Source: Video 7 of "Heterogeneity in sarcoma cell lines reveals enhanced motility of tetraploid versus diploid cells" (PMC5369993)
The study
The authors derive diploid and tetraploid clones from MFH152 and MFH137, lines grown from human undifferentiated pleomorphic sarcomas. They compare the clones' cell cycle, migration and invasion, and test drugs against mitotic and cytoskeletal proteins.

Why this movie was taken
It is one of three matching movies (buffer, reversine, SP600125) of a 3D spheroid assay. About 1,000 cells of a diploid (2n) MFH152 clone were aggregated into a spheroid, then embedded in a collagen matrix with 0.1% serum, used to keep proliferation low. In this movie the matrix contains reversine, an inhibitor of the mitotic kinases TTK and Aurora B; its dose in this assay is not stated. Single panel, greyscale transmitted light, no fluorescent marker; the dark mass at the centre at the start is the spheroid and the grey surround is the collagen matrix. One image per hour, 25 frames, printed clock 00:00 to 24:00 (h:min). Scale bar 50 µm.

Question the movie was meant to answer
How do the spheroid's outline, area and surrounding matrix behave over 24 h in collagen with reversine, and do any cells leave the spheroid?

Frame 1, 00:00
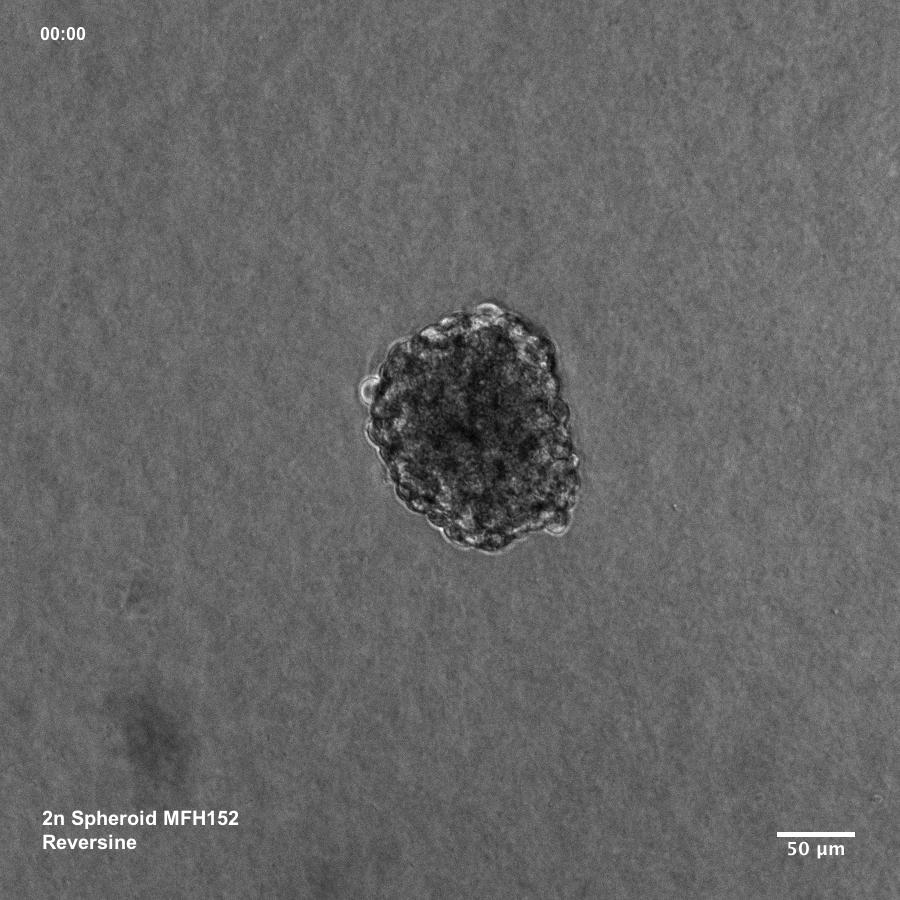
The sarcoma cells here are held together as a compact aggregate, a small model of a tumour nodule facing connective tissue. Cell–cell adhesion and cortical actomyosin tension keep such a spheroid rounded. To invade, mesenchymal tumour cells generally extend actin-driven protrusions, grip collagen through integrins, pull on the fibres and often cut them with matrix metalloproteinases, so escape depends on traction and matrix remodelling winning over cohesion.

Reversine inhibits TTK, which sustains the spindle checkpoint, and Aurora B, which corrects chromosome attachment and supports cytokinesis. Low serum should keep few cells dividing, so the test is probably whether the drug also affects migration, outside its mitotic role; without the buffer movie alongside, this film alone cannot assign an effect to it.

At the start the cells have not invaded. The spheroid is slightly oval, roughly 135 by 155 µm, a plausible size for about 1,000 packed cells, and its core is dark because many cell layers scatter and absorb light. Rounded surface cells give a scalloped edge, and one or two bulge outward while still attached; they could be loosely adherent or blebbing cells. No protrusions enter the collagen, which looks even, with no visible fibre alignment or tracks.

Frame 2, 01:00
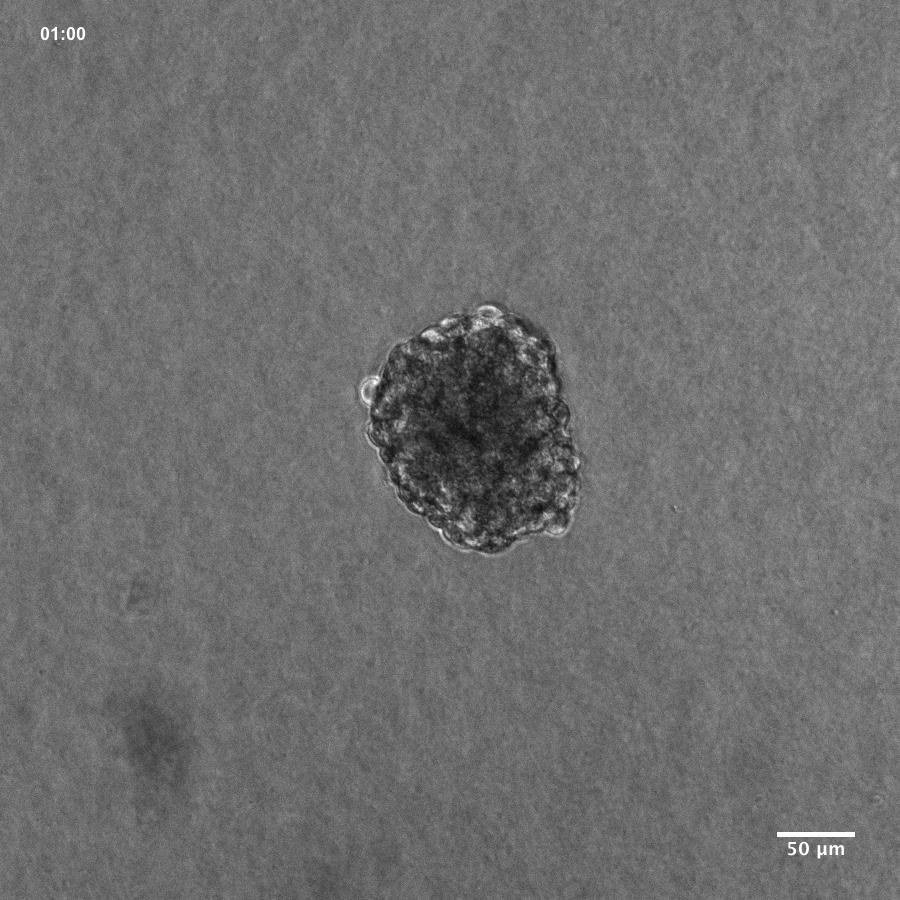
The sarcoma cells stay cohesive through the first hour in collagen and have not begun to invade. The spheroid keeps its oval outline and area, and the rounded cells bulging from its edge remain attached in the same places, so they have neither detached nor spread. The mottling among the cells shifts slightly, which could reflect small shape changes or jostling within the aggregate, though a slight change of focus would look similar.

The collagen shows no new protrusions, tracks or fibre alignment, so any pulling by the cells is still too weak to see at this contrast. The matching spheroid in buffer already carries a fringe of fine protrusions at 00:00 and 01:00. This clone can therefore probe collagen very early, and the bare edge here is a first difference. It is one spheroid per condition, however, and the delay between embedding and the first image may differ.

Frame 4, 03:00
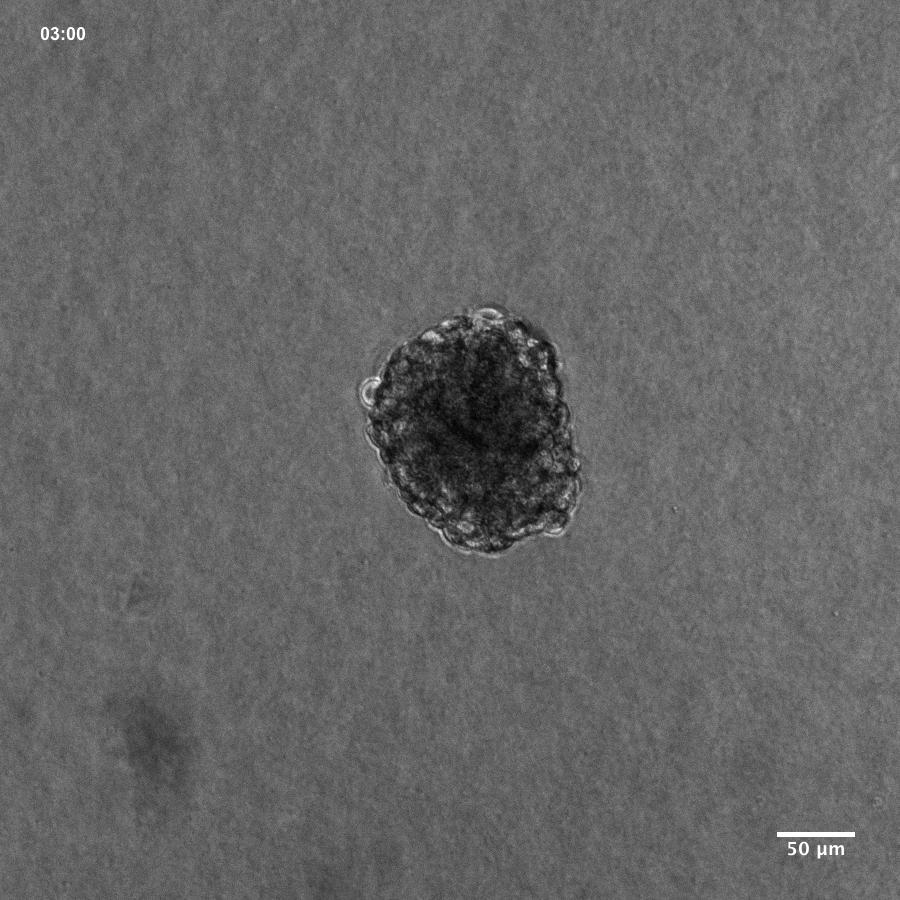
The sarcoma cells remain a cohesive, non-invading aggregate at three hours. Their outline and area hold, so cohesion and cortical tension still balance any pull on the collagen. Small changes in texture among the surface cells suggest limited local shape change, with no net spreading.

The spheroid now passes less light. Its core falls from about 45% to 33% of the brightness of the adjacent collagen, while the collagen itself is as bright as at 00:00. Most of the drop falls between 02:00 and 03:00, when the whole field also dims, so part may come from illumination or focus. Closer packing, a thicker spheroid or more light-scattering cells could all contribute; area alone shows no compaction yet.

The rounded bodies on the edge stay in place. Individual blebs usually swell and retract within minutes, so the most prominent one, about 15 µm across, is more likely a whole, loosely attached cell. A cell held in mitosis is also less likely, because TTK inhibition normally hastens mitotic exit.

No protrusions or aligned fibres are visible in the matrix. In buffer, the spheroid at this hour already bears many protrusions and loosens along one flank, so these cells are slow to engage the collagen, plausibly because of the drug.

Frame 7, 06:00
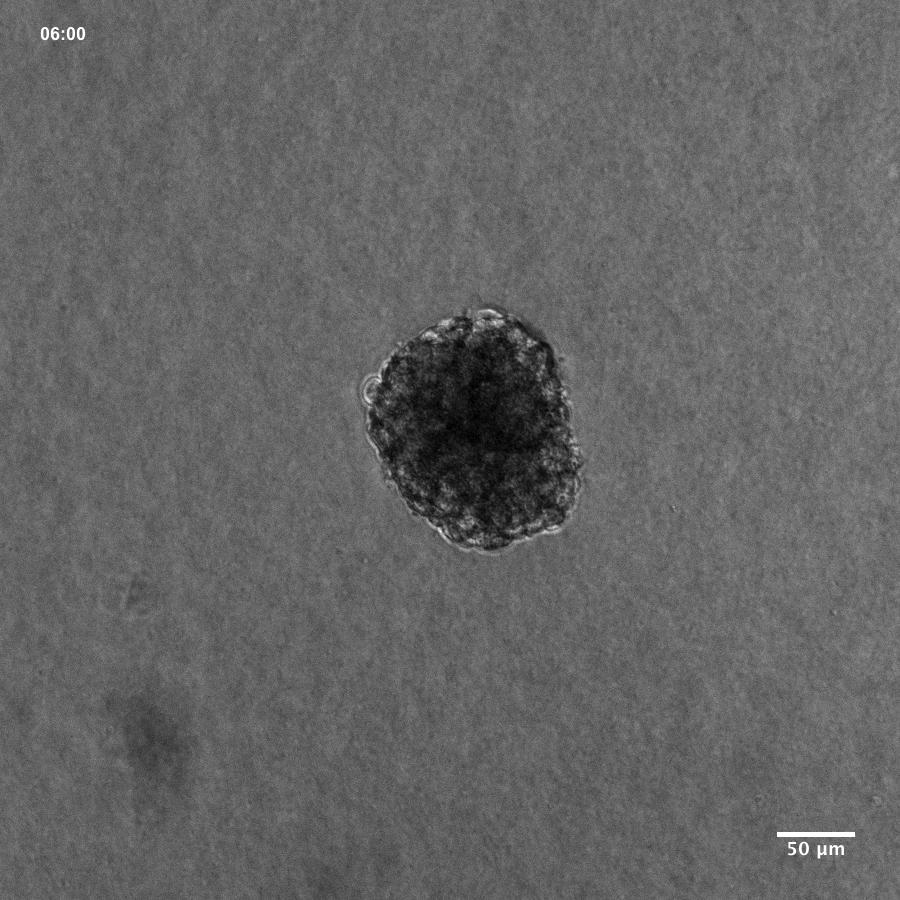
The surface cells are fitting more closely into the spheroid's contour, while the whole remains cohesive at six hours. Several scallops become shallower, a corner cell's bulge sinks partly back toward the outline, and the area has fallen by only about 1%. Stronger cell–cell contacts or cortical tension could smooth a surface this way over hours, as in compacting aggregates. The collagen about 35 µm beyond the edge has shifted inward by roughly a quarter of a micrometre, less farther out. That fits a gel drawn gently by a tightening, partly attached spheroid, though it is near the limit of what can be followed. The core keeps darkening, more than such slight shrinkage would explain.

The most prominent rounded cell stays attached in the same place, supporting a loosely held cell over a transient bleb. On the opposite flank, a small knob at 05:00 is joined by a few fine irregularities only a few micrometres long. They may be early protrusions probing the collagen, or small blebs or cell fragments; none has lengthened into an invading process. No cell has left and no fibre alignment is visible, so any traction remains weak.

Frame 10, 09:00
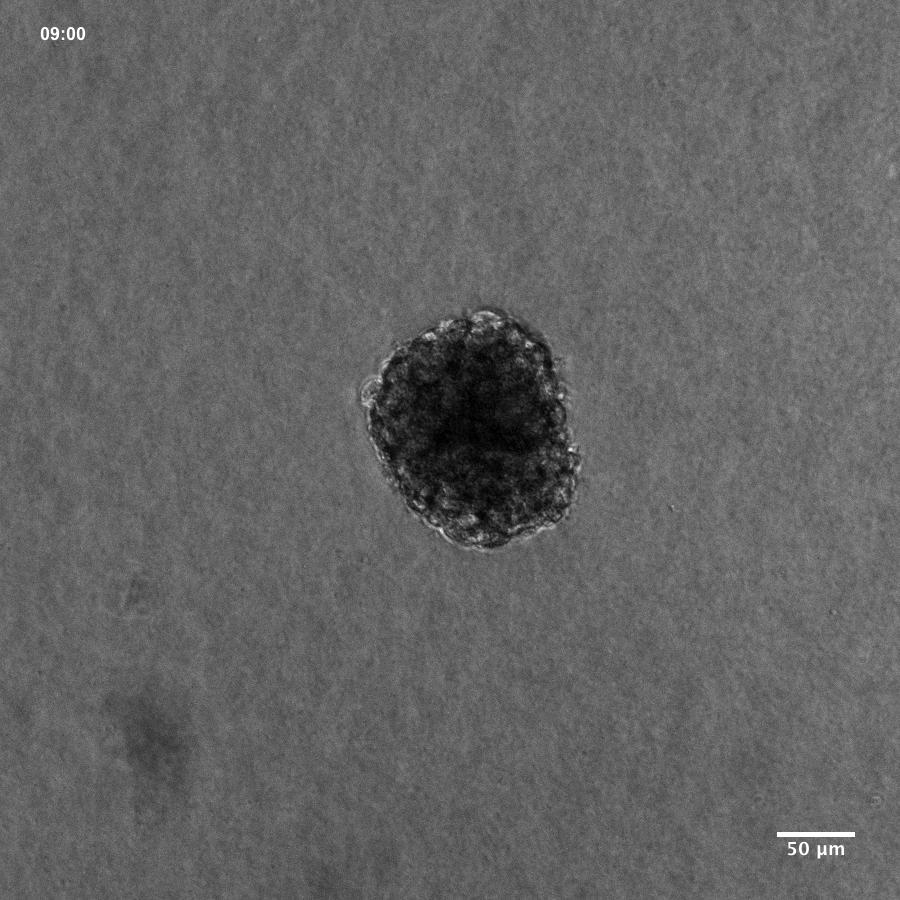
The spheroid compacts slightly instead of invading. By nine hours its area is about 3% below the start, its long axis is a few micrometres shorter, and the contour is smoother overall than in the first hours. The collagen some 35 µm beyond the edge has moved inward by about half a micrometre, and by less with distance. A spheroid that tightens while gripping the gel would draw it in this way; the pull is small and aligns no visible fibres.

On the flank opposite the prominent rounded cell, the fine irregularities persist and a shallow indentation between neighbouring cells becomes clearer. They remain only a few micrometres long, so actin-driven probing is possible but has not become a stable, collagen-gripping process. Small blebs or debris would look similar, and hourly images would miss their turnover. The corner bulge rounds in a little further.

The rounded cell stays attached, but its interior looks granular and its rim is interrupted, perhaps from a change in its surface or contents, or from focus.

No cell has left. In buffer, the same clone has already shed separate, elongated cells into the collagen by this hour. The clone can invade in this assay, and its failure here is consistent with inhibition by reversine.

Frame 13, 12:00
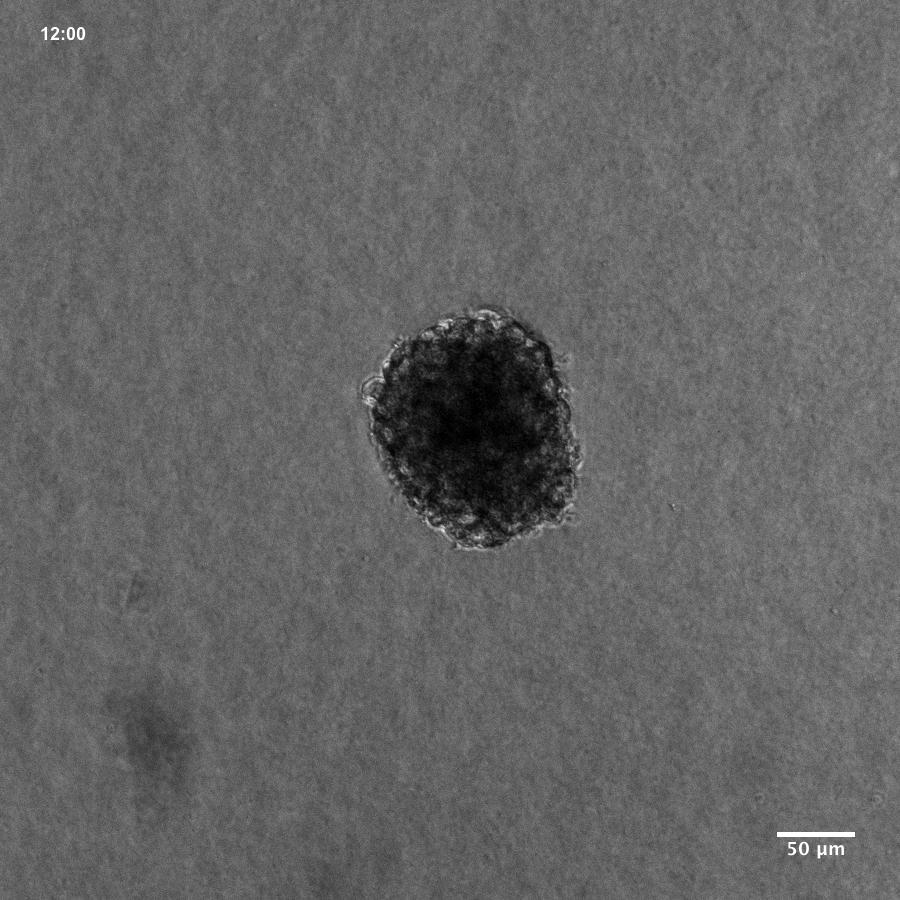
Surface cells now seem to be probing the collagen at several places, though none has begun to invade. The fine irregularities on the flank opposite the rounded cell have become short, spiky or looped projections, mostly about 5 µm and at most about 10 µm long. Smaller ones appear from about 10:00 at the base, on the flank below the rounded cell and on the shoulder above it. Their hour-to-hour persistence favours actin-driven protrusions over blebs, which turn over in minutes, although clinging debris remains possible at some sites. At the lower corner of the opposite flank the outgrowth is a small rounded knob, more like a bleb or cell fragment than a spike.

The slight compaction has levelled off: area and the inward shift of the collagen hardly change after nine hours, while the core continues to darken. No cell body follows a projection outward and no fibres align, so the probing adds no measurable pull. If these are protrusions, reversine has not abolished them, but they come hours later and stay far shorter than in buffer.

The rounded cell stays attached and regains a continuous rim, but its interior remains granular and a bright patch sits at its underside, so its change since the early hours is lasting.

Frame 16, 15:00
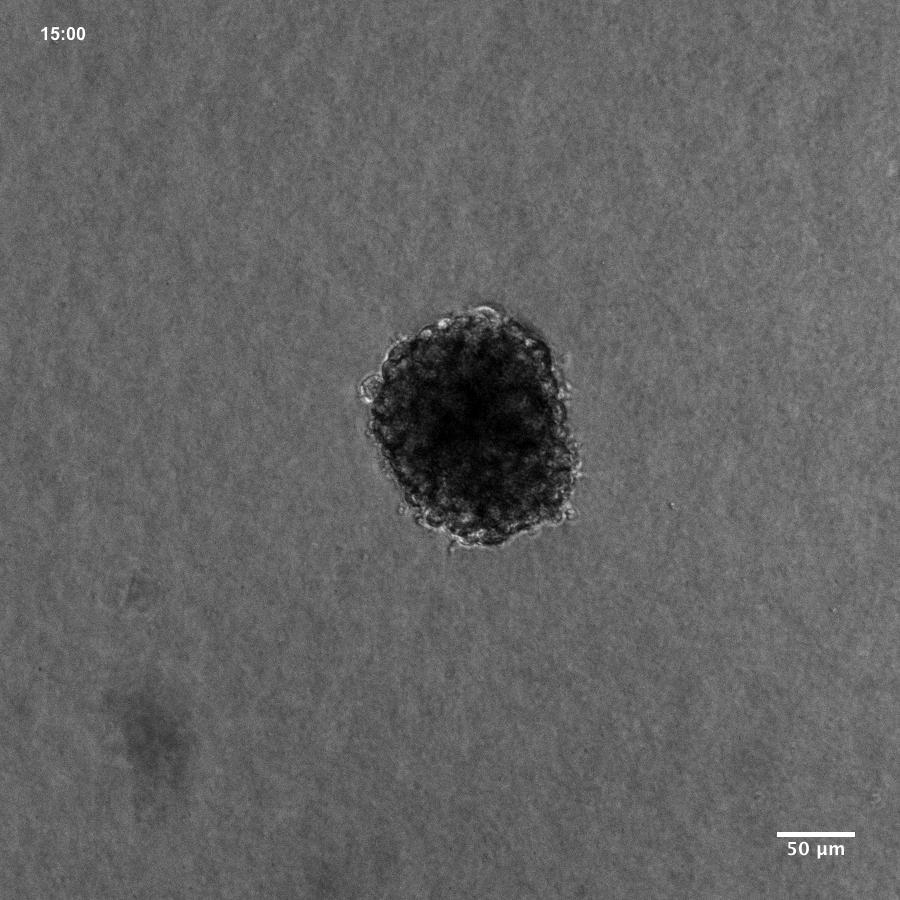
Protrusive activity is spreading around the surface of the spheroid, but the sarcoma cells still do not invade. On the flank below the rounded cell, one projection becomes clear at 13:00 and 14:00 and is lost by 15:00, when small knobs roughen the edge nearby. At the base, one projection lengthens into a distinct, slightly hooked spike. On the opposite flank, a thin, straight spike appears at 13:00, brightens at 14:00 and is still present, if less distinct, at 15:00. Sites that extend while others withdraw fit actin-rich protrusions better than passive debris. The rounder knobs, including the one at the lower corner, could be blebs or fragments.

The projections stay within about 10 µm, and the spheroid's area and outline hold. The cells can therefore probably probe the collagen, but have not turned that contact into enough traction or matrix cutting to move a cell body outward. No clear fibre alignment appears, and the rounded cell remains attached. In buffer at this hour many elongated cells lie well outside the spheroid, so the step missing here is one this clone can normally perform.

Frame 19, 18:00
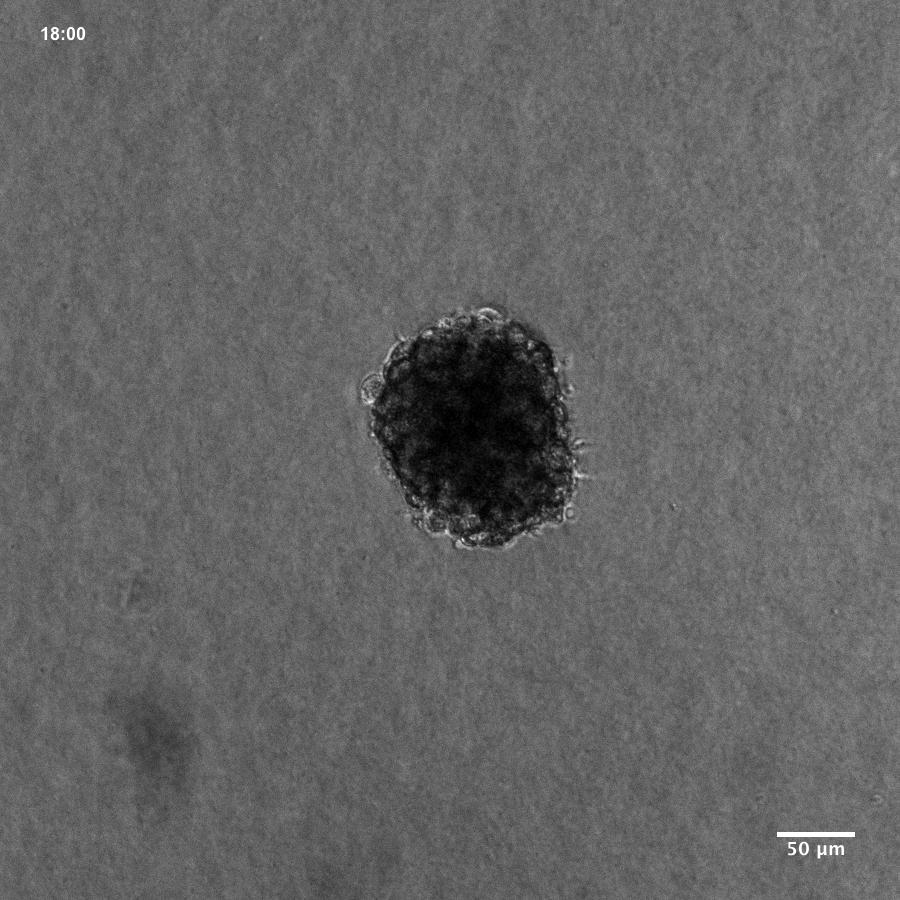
Some surface cells are now holding protrusions in the collagen for hours while others withdraw theirs, and none has invaded. On the flank opposite the rounded cell, two neighbouring spikes stand out from 16:00 and are still there at 18:00. The lower, clearer one, about 10 µm long, occupies the site where a thin spike appeared at 13:00. It lies along a faint line in the gel visible since the start, so it may follow a collagen fibre. Its straightness and persistence suggest an actin-rich protrusion, perhaps stabilised by integrin attachment, though hourly frames cannot exclude repeated regrowth at one site. Meanwhile the hooked spike at the base shortens to a rounded stub at 17:00 and a small knob at 18:00, as a retracting process would. A thin spike becomes clearer on the shoulder above the rounded cell.

Other surface cells round up: individually outlined, rounded cells become distinct beside the rounded cell and along the lower flank below it, and a ring-like body about 8 µm across persists at the lower corner opposite. They could be loosening, blebbing or dying cells.

The spheroid's outline and area hold, no cell body advances behind a spike, and the collagen is drawn in no further. The limiting step therefore seems to lie after protrusion, in pulling, matrix clearance or release from neighbours. The rounded cell stays attached.

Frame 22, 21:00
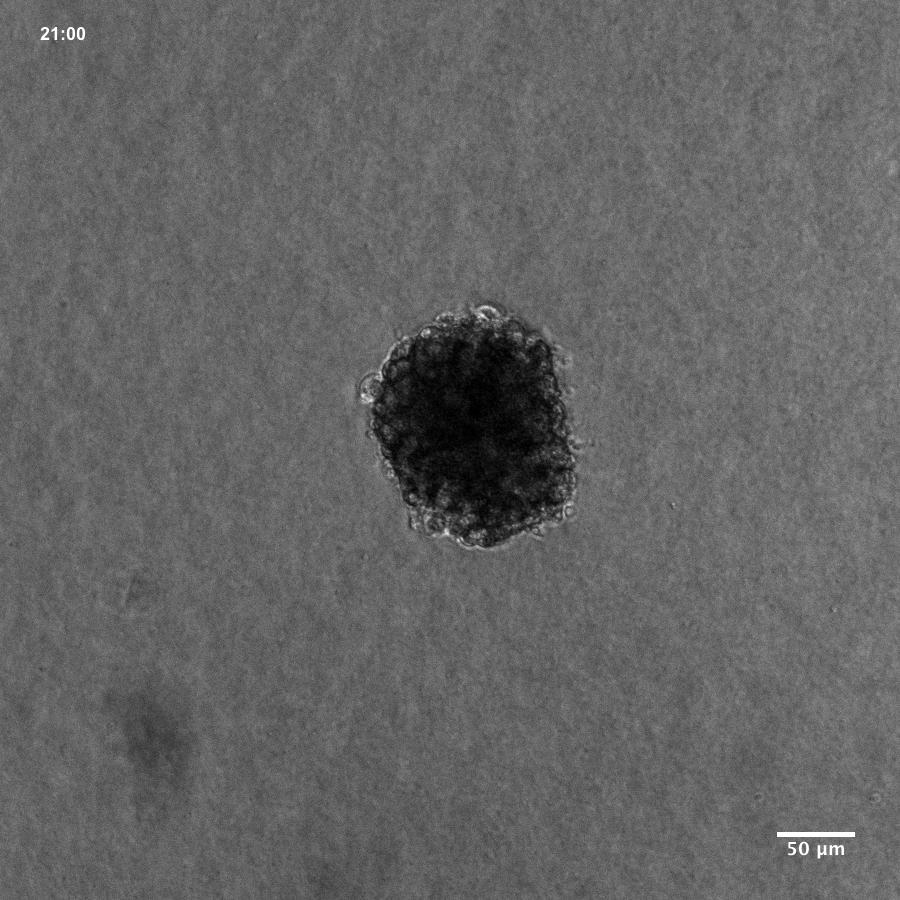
Surface cells are still extending and losing protrusions without turning them into invasion. Of the two neighbouring spikes opposite the rounded cell, both remain at 19:00, but the lower, previously clearer one is essentially gone by 20:00, after some six hours at one site. The upper one persists, reaching roughly 10–15 µm, though it looks thin and beaded by 21:00. Loss of one beside a survivor fits local retraction, perhaps as actin disassembles or collagen adhesions fail, better than a general focus change. The knob left by the earlier base spike disappears by 19:00, while a new small spike forms along the base toward the opposite flank by 21:00.

The rounded cells along the lower flank below the attached rounded cell stand out more and bulge slightly from the contour, with small bodies clustered at their edge. Rounding without spreading is not how mesenchymal cells invade; blebbing, early death or weakened contacts are possible.

At 20:00 a blurred, curved process lies off the shoulder above the opposite flank, but it has largely faded an hour later and is too brief and out of focus to count as invasion.

Area holds, the rounded cell stays attached, and no fibre alignment appears. The limiting step may still lie after protrusion, but this turnover suggests that poor protrusion stabilisation could also limit escape.

